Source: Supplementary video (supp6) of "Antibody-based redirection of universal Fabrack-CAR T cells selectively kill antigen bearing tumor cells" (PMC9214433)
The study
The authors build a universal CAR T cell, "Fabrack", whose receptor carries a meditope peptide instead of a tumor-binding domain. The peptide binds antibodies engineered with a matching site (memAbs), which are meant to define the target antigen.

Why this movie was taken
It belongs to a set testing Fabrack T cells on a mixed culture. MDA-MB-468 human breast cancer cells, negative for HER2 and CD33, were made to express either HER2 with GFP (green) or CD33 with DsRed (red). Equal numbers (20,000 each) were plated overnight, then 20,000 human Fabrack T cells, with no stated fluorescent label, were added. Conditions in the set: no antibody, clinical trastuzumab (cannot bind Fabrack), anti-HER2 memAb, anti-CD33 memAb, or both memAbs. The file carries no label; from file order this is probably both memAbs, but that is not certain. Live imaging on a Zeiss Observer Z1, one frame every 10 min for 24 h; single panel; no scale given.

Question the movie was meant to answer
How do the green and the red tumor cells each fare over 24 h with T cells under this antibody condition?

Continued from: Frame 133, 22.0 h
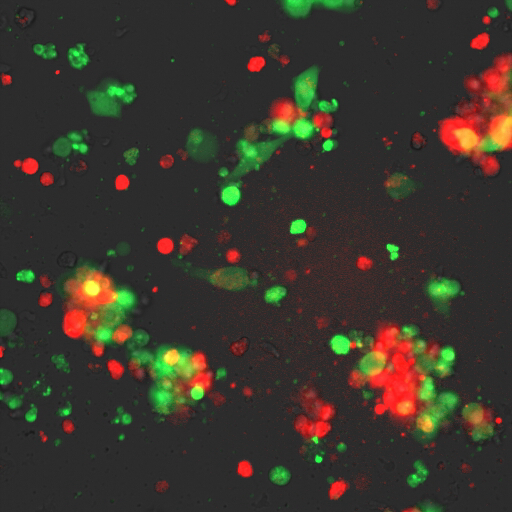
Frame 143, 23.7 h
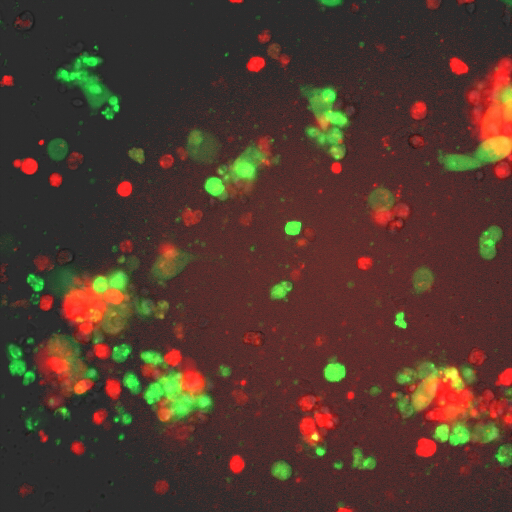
By the end, both tumour lines have largely lost their spread monolayer, which fits both memAbs being present. Killing still looks incomplete. The tailed HER2 cell left of centre shortens and moves toward the left aggregate, mostly between 22.7 and 23.0 h and again after 23.3 h, with its tail trailing; a CD33 body lies against it from about 23.0 h. It is motile or being towed. Two other dim HER2 cells stretch out at 22.3 to 23.2 h, then round without losing GFP. At the upper-right clump, an HER2 cell extends from 22.5 h, implying working adhesion.

Elsewhere, the upper-centre group tightens by 22.8 h and separates by 23.2 h; its long spindle shortens among rounded, bleb-like bodies from 22.7 h but still tapers at 23.7 h, so its death is not shown. A third mixed clump gathers at lower left, and the right-hand mass loosens, then compacts, probably through T-cell pulling. CD33 cells remain rounded with DsRed, viability unresolved; the rising haze is probably a contrast effect.

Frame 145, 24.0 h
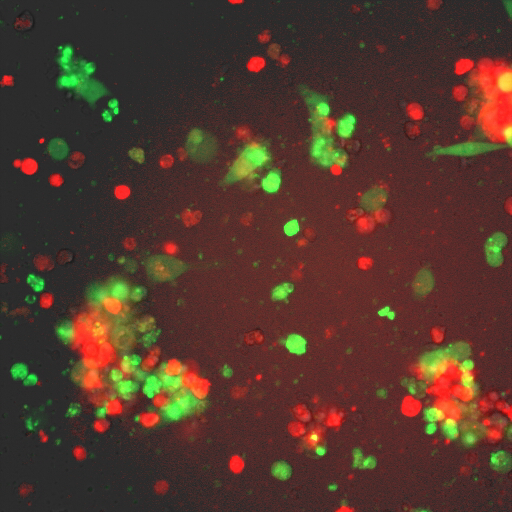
T cells are probably still pulling injured and surviving tumour cells together as recording ends. The two left-hand aggregates join by 23.8 h, and by 24.0 h they connect to the HER2-rich clump beside them, forming one mixed mass. Tumour-cell adhesion could help hold it. A round HER2 cell between the left and right masses jumps toward the left by about two of its own diameters in the last 10 min while nearby bodies barely move. It was probably towed or crawling rather than carried by flow, though a loose cell could also have been displaced.

Some HER2 cells are still alive. The cell at the upper-right clump stretches into a thin spindle, and upper-centre cells extend tapered processes again. The tailed HER2 cell stays polarised with its CD33 companion still close to its edge. It hardly moves in this interval, so whether the companion was towing it remains open.

Isolated CD33 bodies stay rounded and DsRed-filled without respreading. Both lines have thus suffered badly, but HER2 killing is incomplete and CD33 viability remains unresolved.

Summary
Fabrack T cells need a memAb to bridge their meditope receptor to HER2 or CD33; that bridge should trigger a cytotoxic synapse. At 0.0 h most tumour cells of both lines were adherent, many of them spread, with some rounded or already blebbing. Over 24 h both lines largely lost their monolayer, but not in step. HER2 cells broke into GFP-bearing blebs one at a time from about 0.3 h, often within 20 min, which fits caspase-driven apoptosis. The broad CD33 patch kept its area to about 1.8 h, lost a quarter to a third of it by 3.5 h, then split into dense bodies that dispersed by 5.7 h. Survivors kept dividing: CD33 cells at 6.2 to 7.5 h and HER2 cells at 8.0 to 8.2 h and 10.7 h, although one HER2 pair then blebbed by 9.5 h. From about 10 h, and more strongly by 14.8 h, tumour cells gathered into mobile mixed aggregates, probably pulled by unlabelled T cells. The last large spread CD33 pair contracted at 15.0 to 15.3 h, as an aggregate reached it. Aggregates split and fused until 24.0 h, when a few HER2 cells remained stretched and GFP-filled.

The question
The movie answers it partly: both lines fared badly. Spread CD33 cells, abundant at 0.0 h, are scattered survivors by 7.7 h, and the largest pair is lost as spread cells by 15.3 h. HER2 cells pass from sheets to blebs, debris and aggregates, with some survivors. The companion movies support the label of both memAbs. In the two that file order makes no antibody and trastuzumab, both layers persist and DsRed coverage does not fall. In the probable anti-HER2 movie GFP coverage falls by about three quarters while DsRed is kept; in the probable anti-CD33 movie DsRed falls by about 40% while GFP is kept. Here both fall, GFP by about 40% and DsRed by 25 to 40%. GFP coverage also drops by 25 to 45% in the two negative conditions as cells compact, so area alone is not killing; the many small GFP fragments, two to several times more than in those movies, are better evidence. Labels rest on file order, each movie is one field, display contrast varies, T cells cannot be followed reliably and there is no death marker. DsRed-filled round bodies could be dead or alive, so relative killing of the two lines cannot be ranked.

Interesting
First, mixed aggregates move, split and fuse (14.8 to 24.0 h). T cells may tow several targets, perhaps exposing neighbours to serial killing. I am confident of the movement, less so of its cause. Label the T cells, block LFA-1 or actin in them, and compare with no antibody.

Second, several HER2 cells round and spread again (10.5 to 10.7 h, 20.2 to 21.2 h), and some still stretched at the end are dim (24.0 h). In other tumours, single T-cell hits can be sublethal and repaired, killing only when several add up (PMC8410835). Survivors could have recovered in this way or, if GFP tracks HER2, could be low-antigen escapees. My confidence is low, because flat cells look dim and rounding can be mitotic. A calcium or membrane-damage reporter, plus surface HER2 on sorted survivors and rechallenge, would separate these.

Third, some dim HER2 cells carry DsRed specks (visible at 24.0 h). They may have engulfed CD33 debris, as epithelial cells can do with apoptotic neighbours; overlap or autofluorescence is also possible, so confidence is low. Confocal stacks with a pH-sensitive dye on the CD33 cells, with and without an engulfment inhibitor, would test this.

